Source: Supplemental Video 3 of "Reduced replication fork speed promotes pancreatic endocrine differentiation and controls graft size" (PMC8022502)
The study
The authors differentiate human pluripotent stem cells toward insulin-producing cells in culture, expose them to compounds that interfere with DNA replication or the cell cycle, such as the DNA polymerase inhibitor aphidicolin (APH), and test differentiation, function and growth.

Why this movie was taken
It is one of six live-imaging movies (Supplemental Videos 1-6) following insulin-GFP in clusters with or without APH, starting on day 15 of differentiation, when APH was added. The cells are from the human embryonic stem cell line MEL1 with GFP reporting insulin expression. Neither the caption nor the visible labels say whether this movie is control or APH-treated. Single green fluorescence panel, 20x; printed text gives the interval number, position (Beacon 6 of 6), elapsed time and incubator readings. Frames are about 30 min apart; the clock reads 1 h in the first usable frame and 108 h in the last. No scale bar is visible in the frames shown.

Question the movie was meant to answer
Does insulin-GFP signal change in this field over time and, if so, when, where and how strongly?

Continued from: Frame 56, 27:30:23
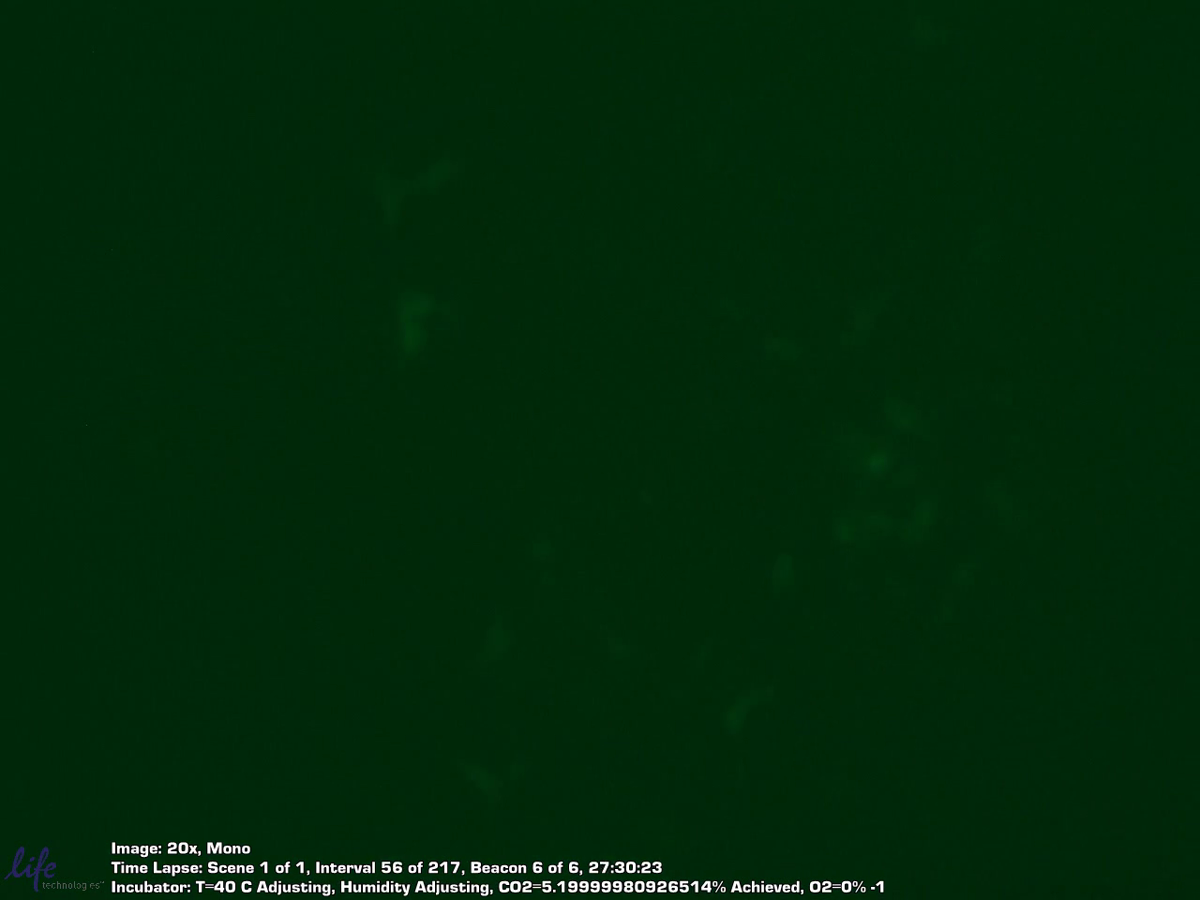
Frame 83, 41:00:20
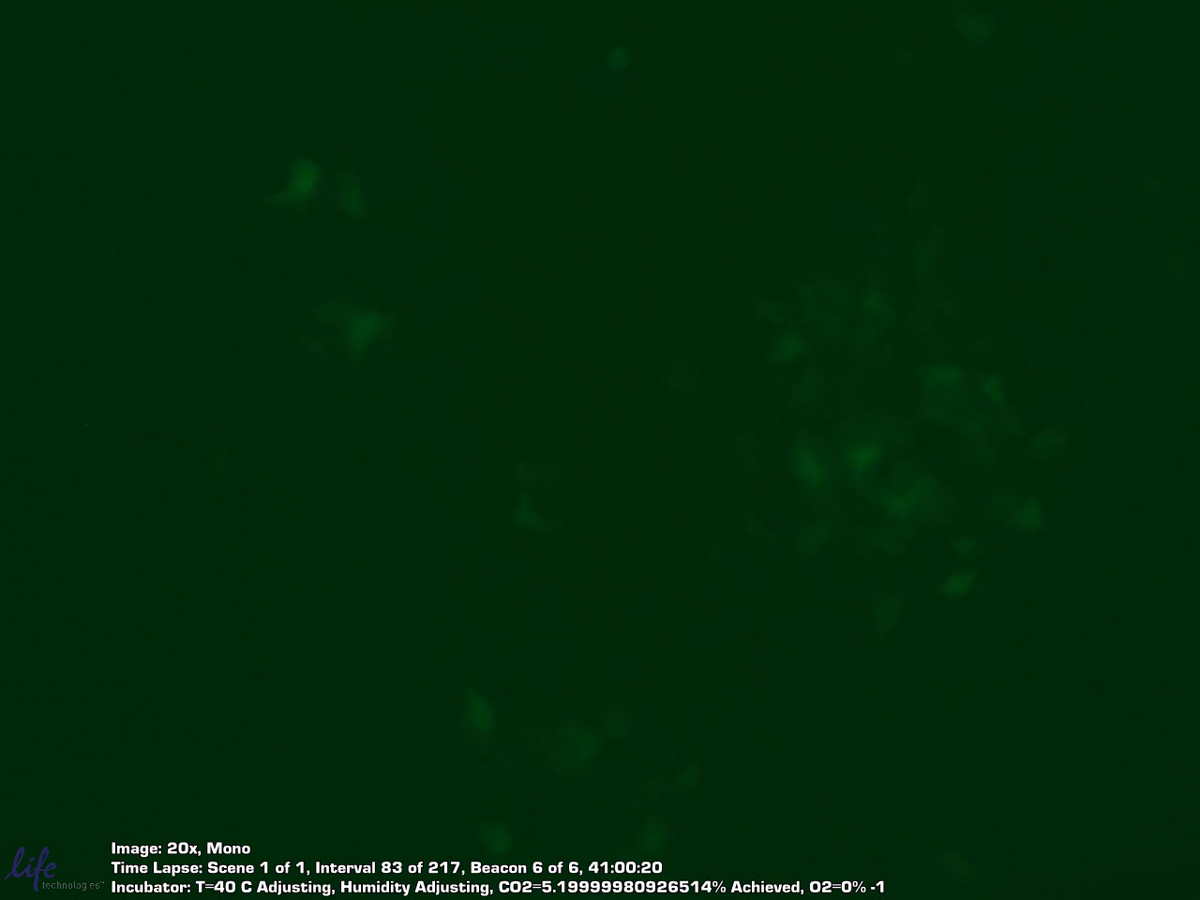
Cells in the right-hand cluster are now very probably accumulating insulin-GFP. Around one compact source with weak neighbours at 27.5 h, a rounded patch of a dozen or more separate sources has emerged by 41 h. The rise was slight until about 34 h and clearer after 36 h. Gradual, uneven brightening against a nearly constant background fits asynchronous insulin transcription with a stable reporter building up in each cell, and is less like the sudden field-wide sharpening at 27.5 h, though focus may still contribute. Dark gaps within the patch probably hold cells not yet expressing insulin, or lying out of focus.

The upper and left groups have also strengthened, so the change is not confined to one cluster. Both moved left while the lower sources moved down, away from the field's centre, and neighbours changed relative positions. This fits spreading tissue with local cell rearrangement.

Output is still low and mosaic. More positive cells need not mean division, since none is resolved here, and aphidicolin treatment remains undetermined.

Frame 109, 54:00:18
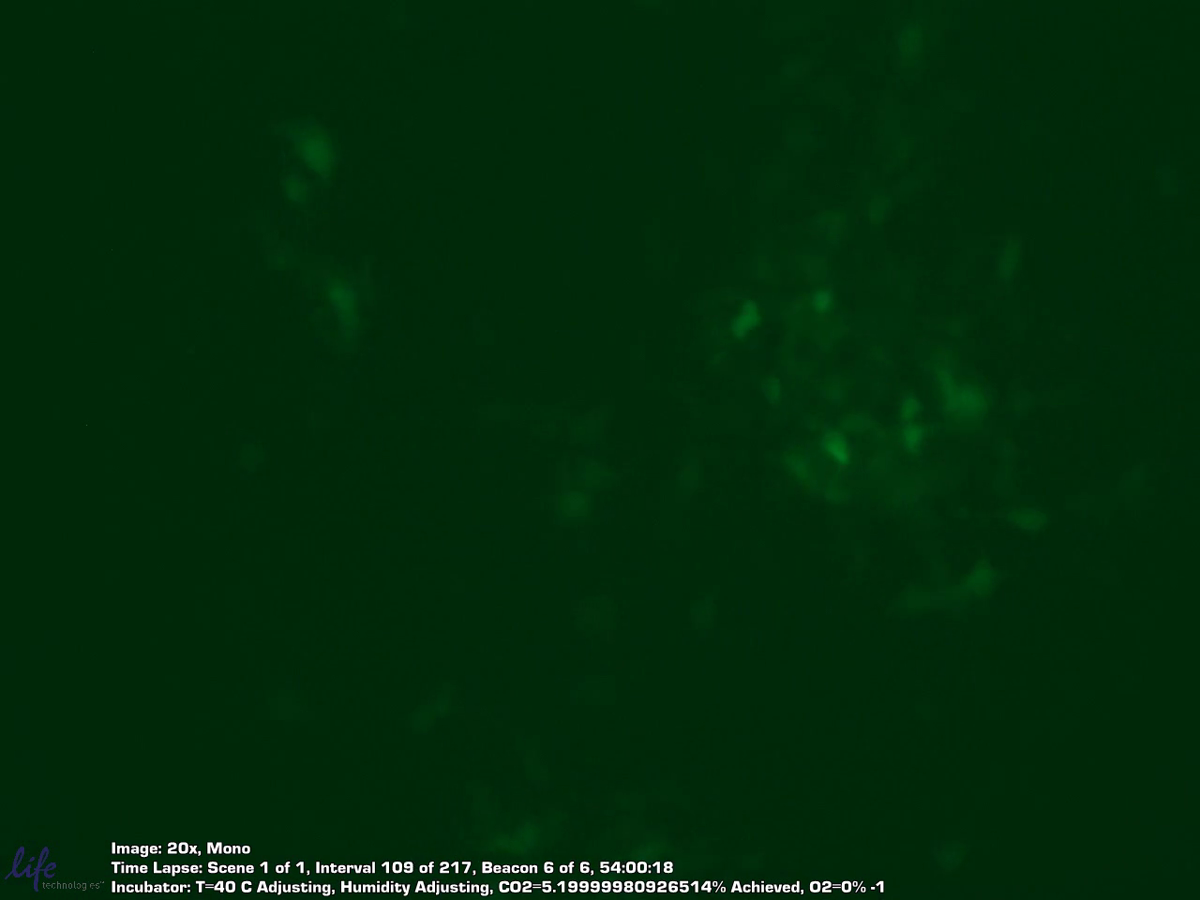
The right-hand cluster as a whole is building up insulin-GFP strongly: its summed signal over background rises at least threefold between 41 and 54 h, quickly to about 45 h and again after 50 h. Within it a subset of cells pulls ahead. From 47.5 to 49.5 h a few compact cells stand out from weaker neighbours, and several bright ones remain at 54 h. The left groups gain far less, so a field-wide focus change is unlikely, though local depth shifts may contribute. Cells probably differ in when they began transcribing insulin and how strongly, with stable GFP widening that gap.

Two of the brightest cells, if matched correctly, look compact at 49.5 h and elongated at 52 h, and between the two left groups a thin strand of drawn-out cells forms a bridge at about 50.5-52 h. Such reshaping fits living, moving cells and weakens the dying-cell explanation for these sources. Faint sources extend in a column above the cluster, through either new expression or cell movement. The lower sources continue downward, some probably leaving view, so their loss does not show insulin shutting off.

Expression remains mosaic, and aphidicolin treatment remains undetermined.

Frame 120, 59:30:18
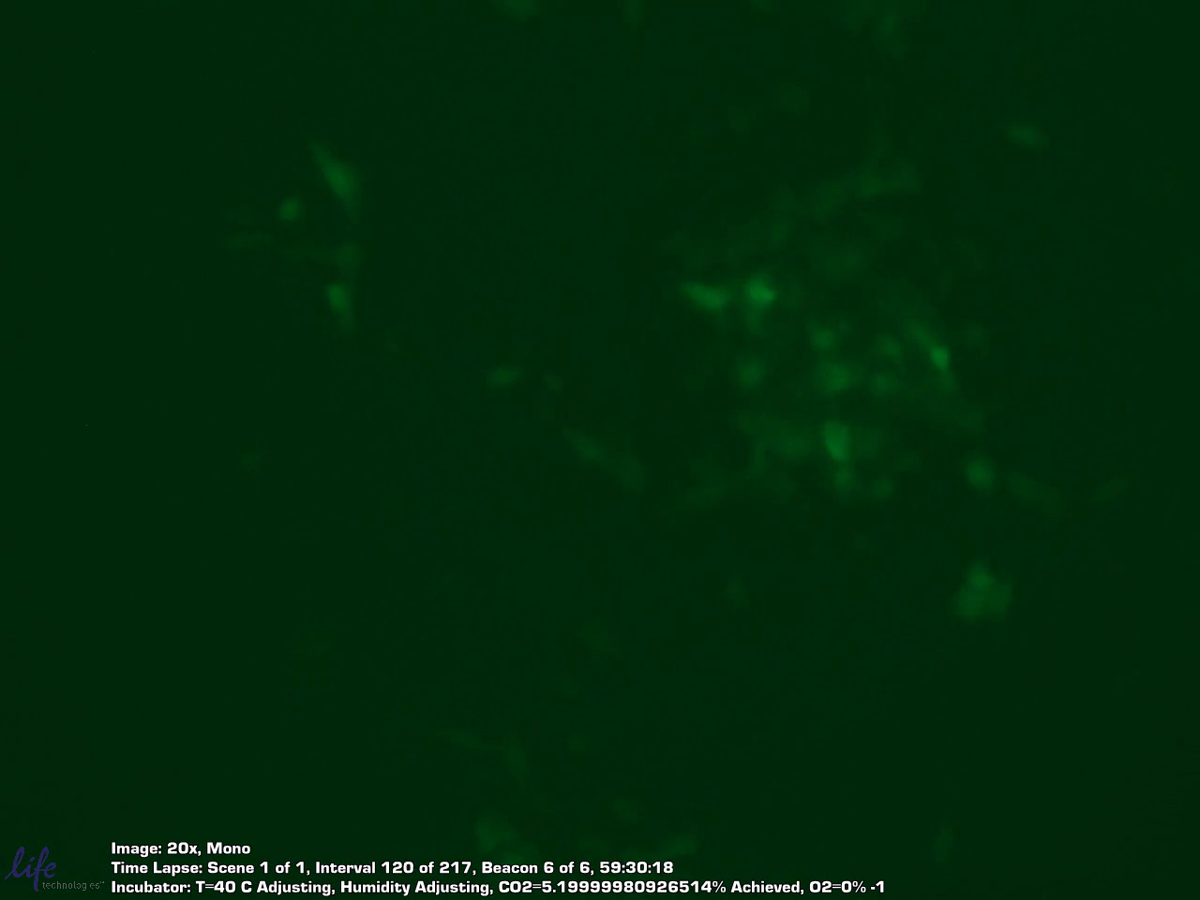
Insulin-GFP-positive cells are moving and changing shape while the right-hand cluster goes on gaining reporter, by roughly 15-30% over the interval, more slowly than before. No single cell accounts for the gain. The lower bright cell stays conspicuous while alternating between elongated and compact. A cell at the right edge narrows into a spindle by about 57 h, then looks more compact. Another, if matched correctly, stretches, slides inward and dims by 59.5 h. GFP stability makes insulin shut-off an unlikely cause of such quick dimming; tilting or sinking out of focus fits better. The lead of individual bright cells at 54 h was therefore probably partly a matter of depth and shape, even though the cluster's total keeps rising.

A weak cell between the clusters appears to move steadily up and left, past its neighbours, suggesting individual migration. The left groups no longer drift left, and the upper one shifts slightly back, so spreading is not uniform. In developing pancreas, endocrine cells also rearrange as they form islets, though clear aggregation is not seen here.

Expression remains mosaic. Motility shows that these cells are alive but does not identify aphidicolin treatment.

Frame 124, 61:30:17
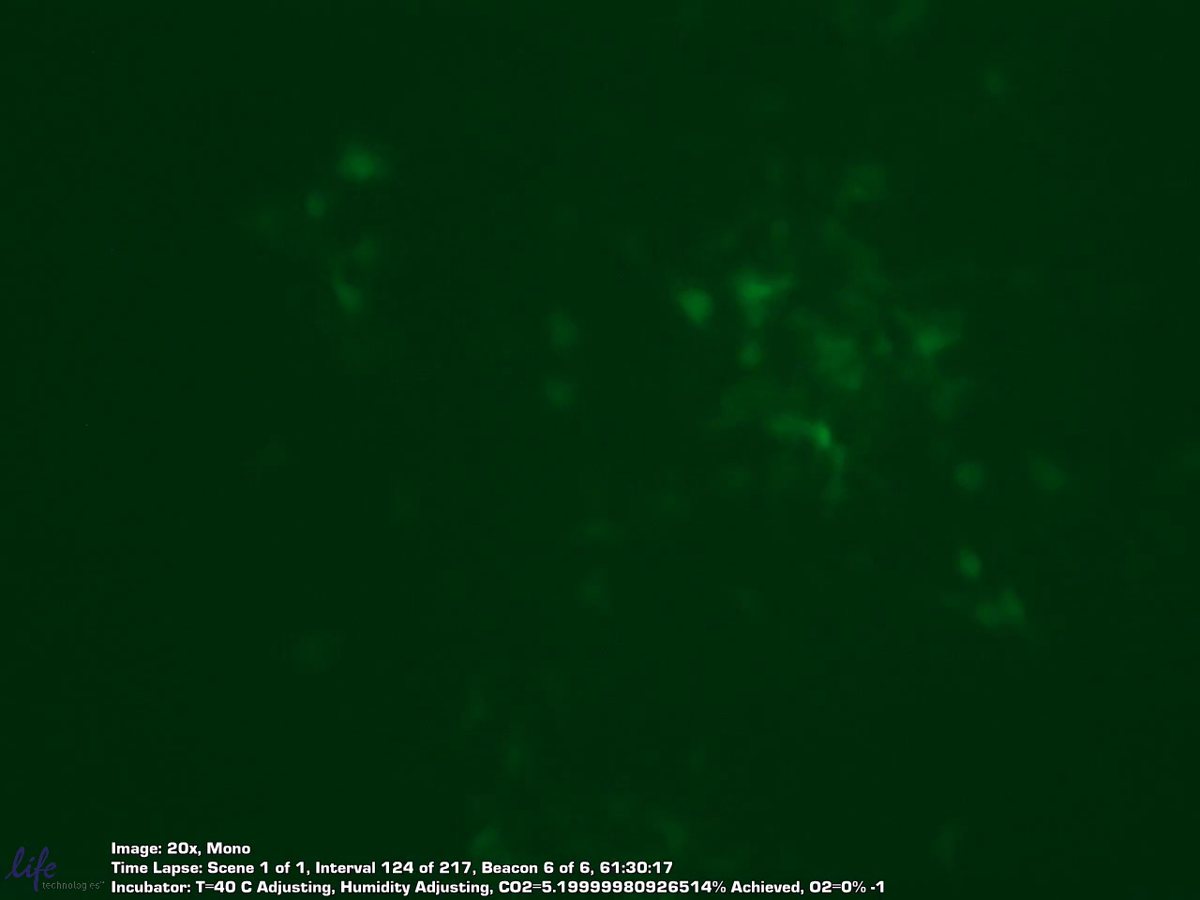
Insulin-GFP-positive cells are rearranging and remodelling their shape, with no clear overall gain in reporter. In the right-hand cluster, the lower bright cell changes from compact to drawn out by 60 h and keeps thin, changing extensions through 61.5 h. These are probably protrusions driven by actin, although overlapping neighbours could look similar. Two cells at the cluster's upper left meet in a continuous band near 60.5 h, then separate, the left one becoming rounder. This suggests brief contact or overlap, not fusion or lasting aggregation.

Below the cluster, a compact cell becomes distinct from a clump by 61 h. The clump was already lobed, so neighbours pulling apart is likelier than division. Two weak cells between the clusters draw closer along different paths, supporting individual migration. The left group has moved back to the right, further weakening continued spreading as an explanation.

Expression remains mosaic, and this motility does not distinguish aphidicolin from control.

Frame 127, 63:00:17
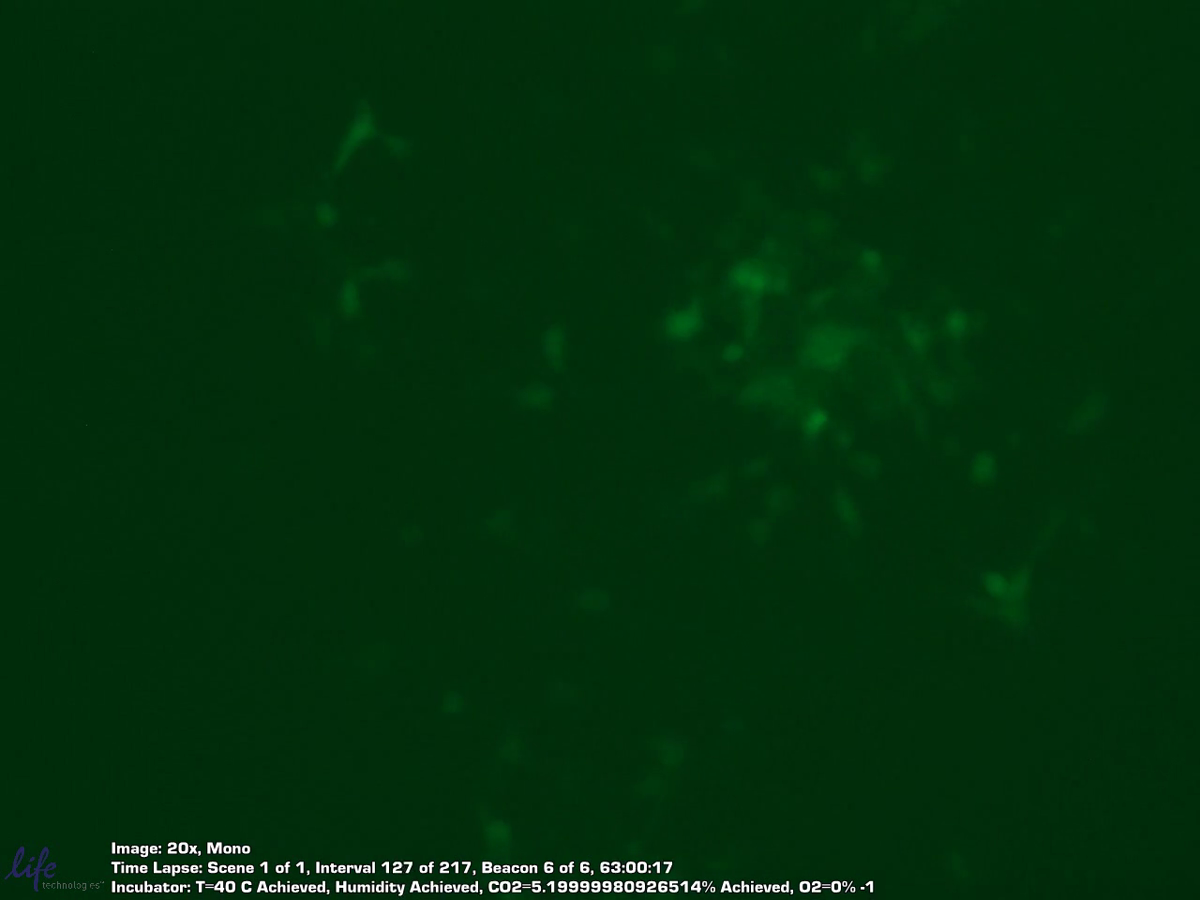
Insulin-GFP-positive cells are still changing shape and contacts quickly, without a clear overall gain in reporter. The lower bright cell in the right-hand cluster has become compact by 62.5 h. Its apparent trailing extension dims and detaches at 62 h, and weak separate spindles lie there afterwards, so at least part of what I called protrusions was probably an overlapping neighbour. Conversely, the upper left cell stretches progressively into a spindle by 63 h, as expected if it is extending along neighbours or substrate.

At the cluster's right edge, a branched source resolves into two bodies by 62.5 h. Overlapping cells moving apart is likelier than division, since endocrine cells are usually postmitotic, but division is not excluded. Below, the compact cell that had left its clump closes with it again, so that separation was only temporary, and a thin process now reaches up and outward.

Weak sources under the cluster sharpen together at 62.5 h, fitting focus or depth better than synchronous insulin switch-on. None of this identifies aphidicolin.

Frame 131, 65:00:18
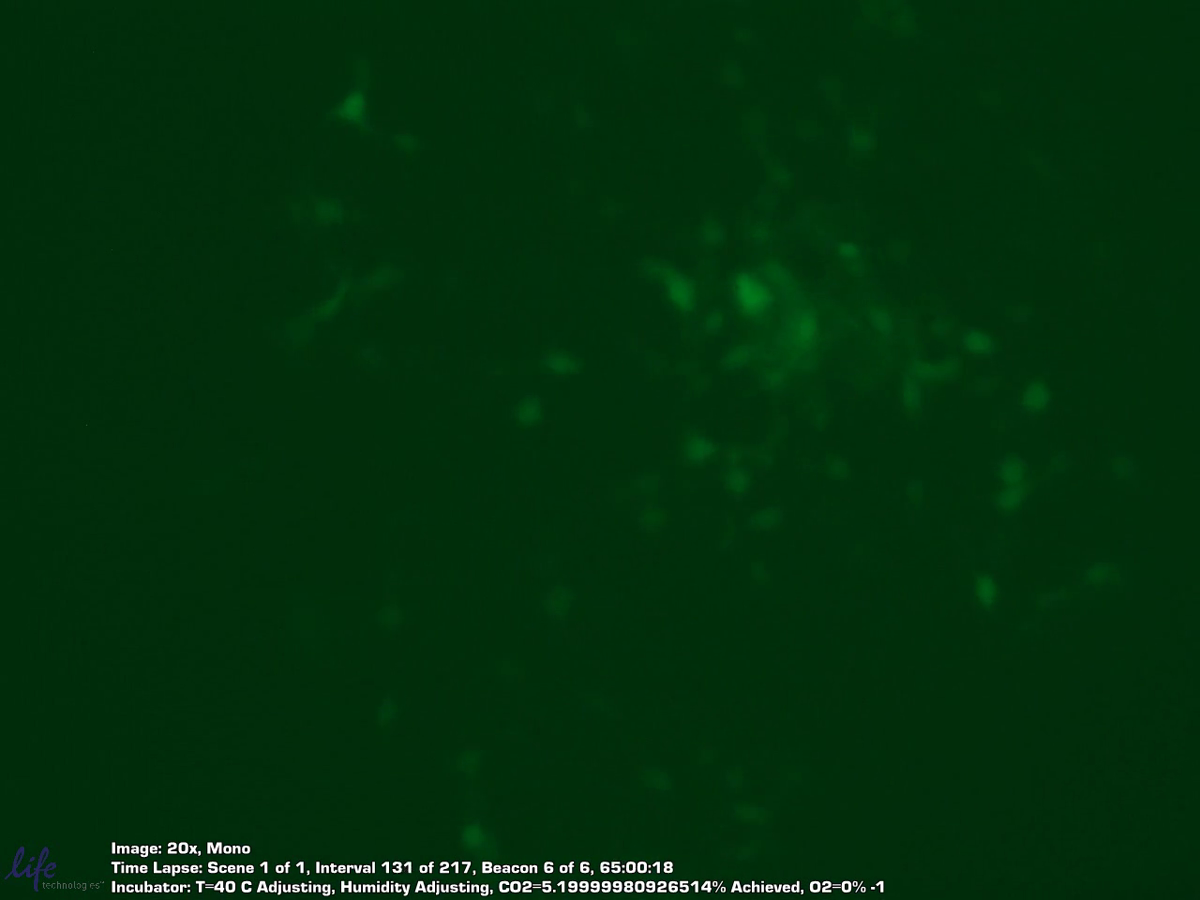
Insulin-GFP-positive cells are migrating individually and exchanging neighbours, with no clear field-wide gain in reporter. The lower bright cell of the right-hand cluster, if matched correctly, moves steadily left and dims by 65 h. Because GFP is stable, a change in depth or shape is likelier than insulin shut-off, so brightness in one frame is a poor measure of transcription.

Below and to the right, the compact cell stays nearly in place while its clump partner leaves after 64 h and probably moves up to another cell, giving a closely apposed pair by 65 h. That pair forms by meeting, not division. The two weak cells between the clusters touch near 64 h, then separate, so contacts do not yet become stable aggregation.

In the upper left group, a spindle retracts by 64.5 h into a compact, brighter body. The same GFP in a thicker cell could explain this gain without new insulin transcription. Aphidicolin treatment remains undetermined.

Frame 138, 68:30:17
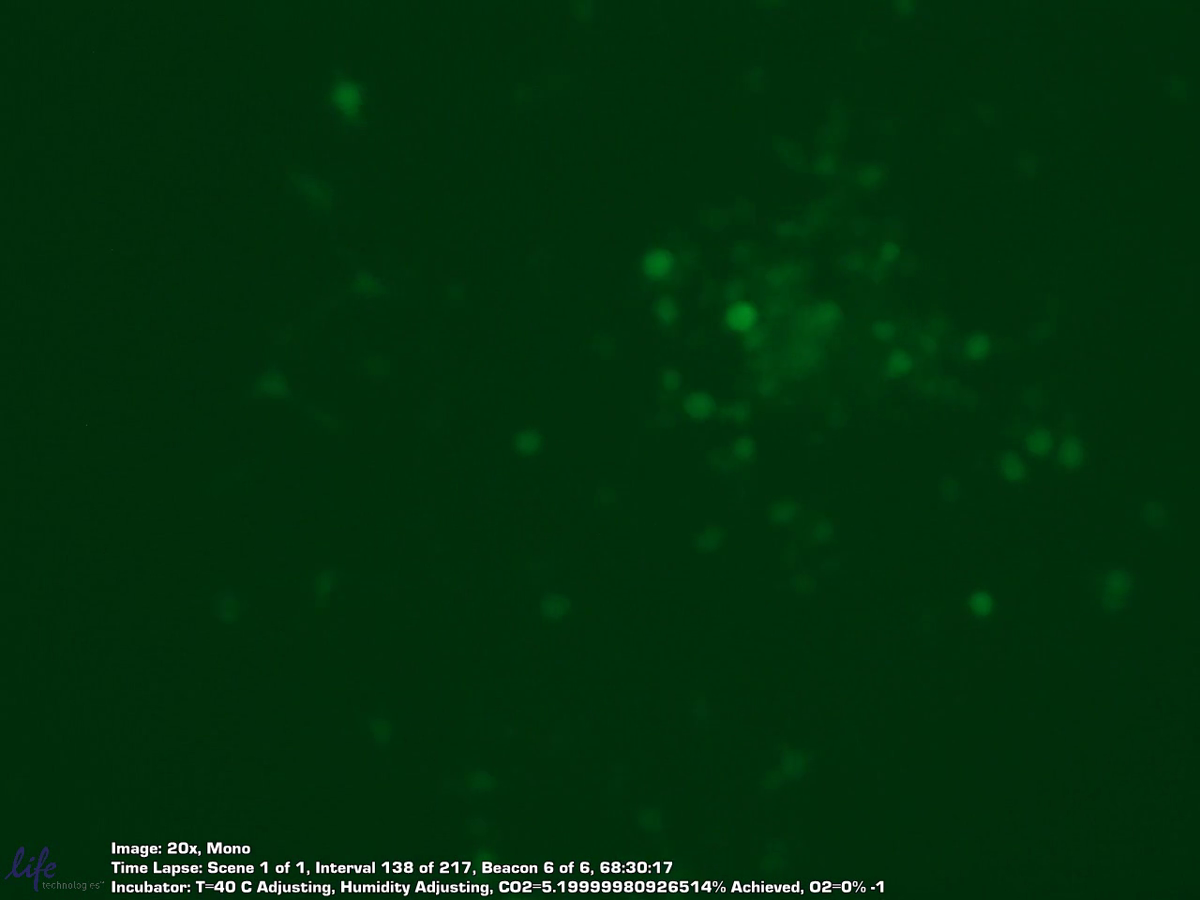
Insulin-GFP-positive cells, especially in the right-hand cluster, retract their extensions and round up between about 65.5 and 67 h, while continuing to move. The upper left spindle becomes a compact disc, and the branched source at the right edge gives way to separate compact cells. Weaker adhesion or altered actomyosin tension probably underlies this. Similar rounding in many cells makes mitosis an unlikely explanation, but shared stress is possible. Bright discs may simply hold the same GFP in a thicker shape, so they need not mean more insulin transcription.

The upper of the two weak cells between the clusters, if matched correctly, migrates steadily right and reaches the cluster's edge by about 68 h. This is the first hint of a cell joining a cluster, though lasting aggregation is unproven. Meanwhile, the closely apposed pair farther right separates as another cell approaches from above, leaving three loose neighbours.

The field's total reporter stays near its highest level through 68.5 h, so most positive cells still hold their GFP behind intact membranes. That excludes widespread lysis so far, but not early stress or commitment to die. Aphidicolin treatment remains undetermined.

